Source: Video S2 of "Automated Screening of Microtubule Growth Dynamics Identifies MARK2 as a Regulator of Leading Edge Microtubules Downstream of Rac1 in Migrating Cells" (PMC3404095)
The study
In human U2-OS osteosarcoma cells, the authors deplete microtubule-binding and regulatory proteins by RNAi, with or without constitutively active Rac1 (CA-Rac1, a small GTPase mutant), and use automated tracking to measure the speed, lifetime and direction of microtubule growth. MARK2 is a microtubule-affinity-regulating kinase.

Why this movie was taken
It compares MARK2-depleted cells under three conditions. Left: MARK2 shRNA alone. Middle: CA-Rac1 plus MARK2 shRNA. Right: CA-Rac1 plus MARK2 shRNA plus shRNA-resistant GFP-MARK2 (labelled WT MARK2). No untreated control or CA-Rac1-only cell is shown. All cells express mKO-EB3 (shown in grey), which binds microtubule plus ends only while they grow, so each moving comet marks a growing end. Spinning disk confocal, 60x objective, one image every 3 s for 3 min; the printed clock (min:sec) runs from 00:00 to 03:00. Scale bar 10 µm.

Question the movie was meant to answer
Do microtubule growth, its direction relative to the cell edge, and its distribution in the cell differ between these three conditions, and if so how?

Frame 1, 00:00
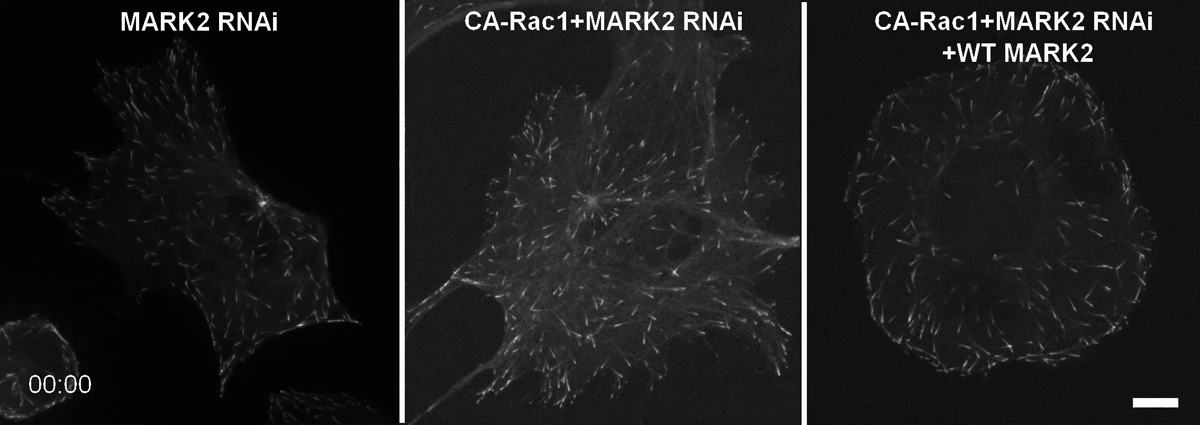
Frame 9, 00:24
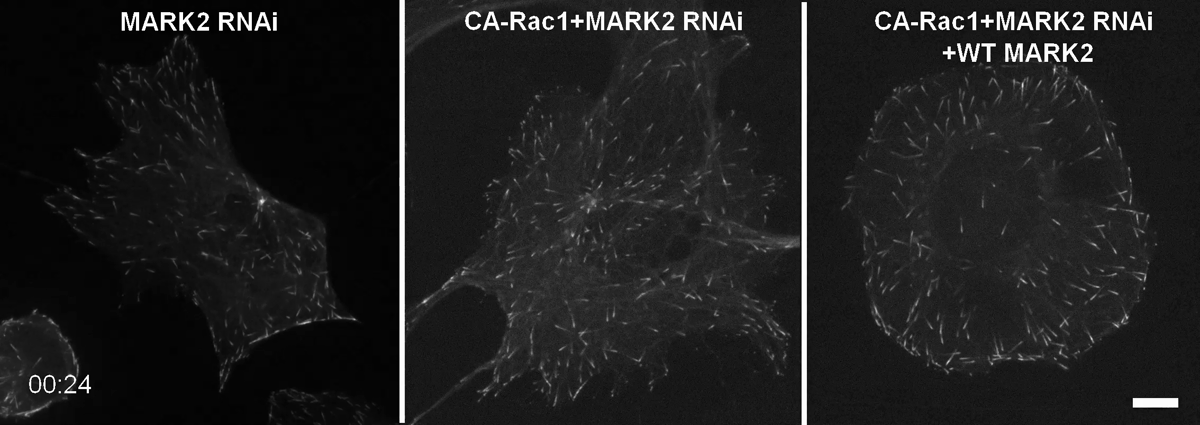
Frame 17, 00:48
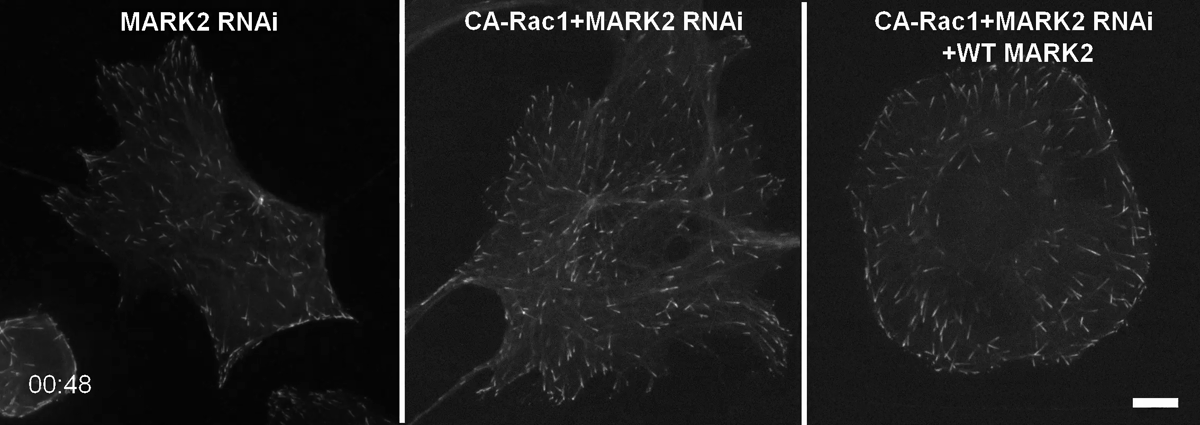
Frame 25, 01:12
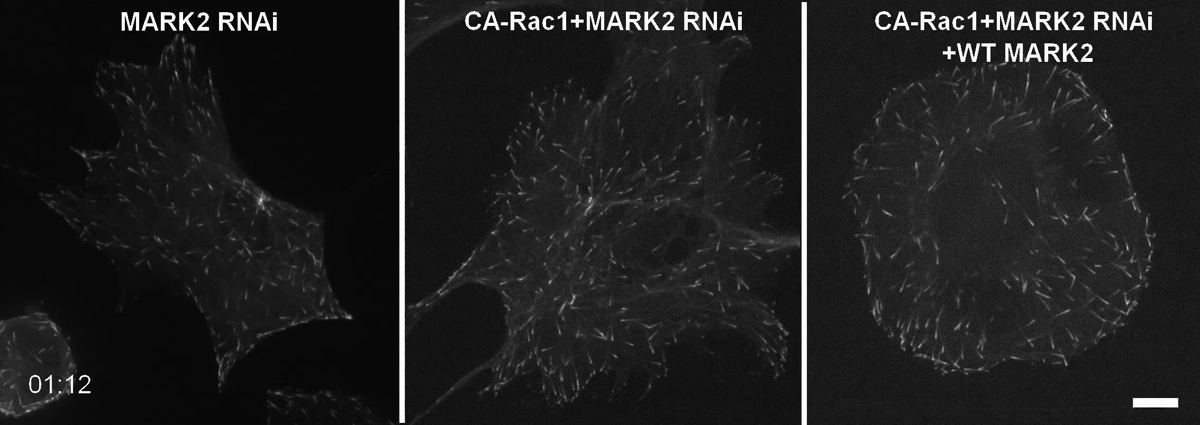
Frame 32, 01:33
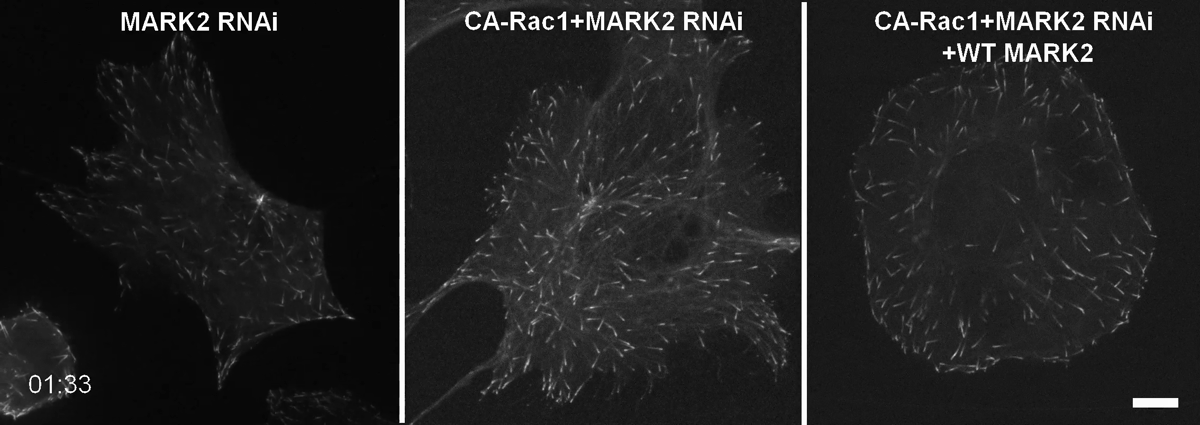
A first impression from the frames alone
With active Rac1, discoid shape and a comet-poor centre appear together only in the cell that has MARK2. Seen: with CA-Rac1, the depleted cell is irregular, with a tail, concave edges and a strong aster. The restored cell is a disc with sparse central growth and outward growth in a peripheral band. By my earlier measurements, 55% of growth 5-10 µm inside the edge points within 30° of outward in the restored cell, against 36% in the CA-Rac1 depleted cell and 21% with MARK2 shRNA alone. Inference: MARK2 could act on microtubules downstream of Rac1. Alternatively it could let Rac1 spread the cell evenly, with a round cell then aligning its microtubules by geometry. The movie cannot separate cause from consequence, and there is one cell per condition.

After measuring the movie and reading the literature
Round shape with active Rac1 needs MARK2
With Rac1 always on, the one cell filmed without MARK2 is ragged and the one given MARK2 back is a round disc, as the paper already states; its sparse centre and extra outward microtubule growth are not shown to be signs of MARK2, because control cells do not fit.

The tests that would settle cause (identical micropatterns, kinase-dead rescue, many cells) cannot be run here. There is one cell per condition.

A cell with Rac1 locked on usually spreads into a disc. The first reader saw that in Video S2 the disc, a sparse centre and outward microtubule growth coincide only in the cell that got MARK2 back.

The shape difference is real. Two of two CA-Rac1 cells with MARK2 are discs (circularity 0.83, and 0.81 in Video S1); the one without is ragged, 0.23. The paper says this directly: MARK2 depletion abolished the discoid morphology and GFP-MARK2 rescued it, with another fixed set in Fig. 4B, where the contrast is milder. The core of the finding is published.

The angle numbers reproduce: 55%, 38% and 20% of growth 5-10 µm inside the edge points outward, and time reversal removes it. But the CA-Rac1 disc with its own MARK2 scores only 37%, so this is not a MARK2 signature. Geometry is part of the answer: growth radiating from one origin would give 74%, 52% and 29%, and all three S2 cells reach about 70% of that. It is not all of it. In S1 the same ratio is 0.43 for the disc and 1.1 for the control, and at matched positions the restored cell still exceeds the depleted one, 0.69 against 0.55.

The sparse centre is not specific. Comet density falls as steeply in the irregular control cell (15.1 to 3.3 per 100 µm²), while DN-Rac1, with MARK2, stays dense. The nucleus explains part of it.

What separates the three CA-Rac1 cells is the outermost 2 µm. Where the edge faces the array's origin, 86-90% of growth runs along the rim in the two discs and 30% in the depleted cell. This agrees with Fig. 4G. Against it, the unmatched measure within 5 µm shows no loss (65% against 62%), and I chose the matching afterwards. It shows that local edge angle alone is not the cause in these cells. Curvature, protrusion and actin flow remain unmatched, and both states exist from the first frame.

The reader's doubt about shape is fair and the passages I read do not address it. In Fig. 3B the five other example knockdowns stay roughly disc-like with parallel growth, while MARK2 knockdown loses both. Microtubules following cell shape is known elsewhere (PMC5093320), and MARK2 has actin links (PMC6597755).

Judgement: a correct sighting of a reported phenotype; two of its three features fail against controls, and cause stays open.

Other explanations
1. MARK2 acts on microtubules and the disc follows. For: rim-parallel loss survives local matching, 3 cells. Against: no time order, both states exist from 00:00. 25%.
2. MARK2 lets Rac1 spread the cell evenly and microtubules follow. For: in Fig. 3B the 5 other example CA-Rac1 knockdowns are roughly disc-like by eye and keep about 65-75% parallel growth in Fig. 3C; MARK2 knockdown loses both, so shape and orientation go together in 6 of 6 examples. Against: the local matching test, though it does not match curvature. 35%.
3. Parallel effects on both. 35%. Remainder: 4.
4. Cell-to-cell variation. Shape: unlikely, repeated in fixed cells of Fig. 4B and stated in text; but in Fig. 4B the depleted cell is only moderately angular and the CA-Rac1 cell is not a perfect disc. Sparse centre and 55% outward: quite possible.
5. Nucleus and focus cause the sparse centre: part only (restored 2.5 per 100 µm² over the nucleus, 4.4 outside it beyond 15 µm). Focus not tested.
6. Tracking or display artefact: time reversal and three thresholds argue against it; shuffle of the strict set not run.

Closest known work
PMC3404095 (source, opened): nearest. Same shape loss and rescue and edge-parallel growth. Left as new: only the control comparison, radial density and position-matched angles on 6 cells, none amounting to a new biological finding.
PMC5093320 (opened in passages): microtubule alignment follows cell shape in Drosophila epithelium through angle-dependent boundary collisions; no Rac1 or MARK2.
PMC6597755 (opened in passages): MARK2 monitors actin stress fibres and sits on retraction fibres; supports an actin route; no CA-Rac1 disc.
PMC7382239 (listing only): cytoskeleton under geometry control in isolated plant cells.

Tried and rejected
Loose track filter: rejected, 30-50% as many tracks in shuffled frames. Unmatched parallel fraction within 5 µm (0.65 depleted, 0.62 restored, 0.75 CA-Rac1) did not reproduce Fig. 4G, probably because growth along tails and concave sides counts as parallel; restricting to radially facing edge gave 0.29, 0.58, 0.73. This restriction was chosen after seeing the unmatched result. Comet-poor centre as a MARK2 sign: rejected, control cell shares it and DN-Rac1 lacks it. Outward growth as a MARK2 sign: rejected, the CA-Rac1 control scores 0.37. Geometry as a full account of outward growth: rejected, it fails in S1. A rounded neighbour in the MARK2 shRNA panel was not used: cut by the frame, transfection unknown.

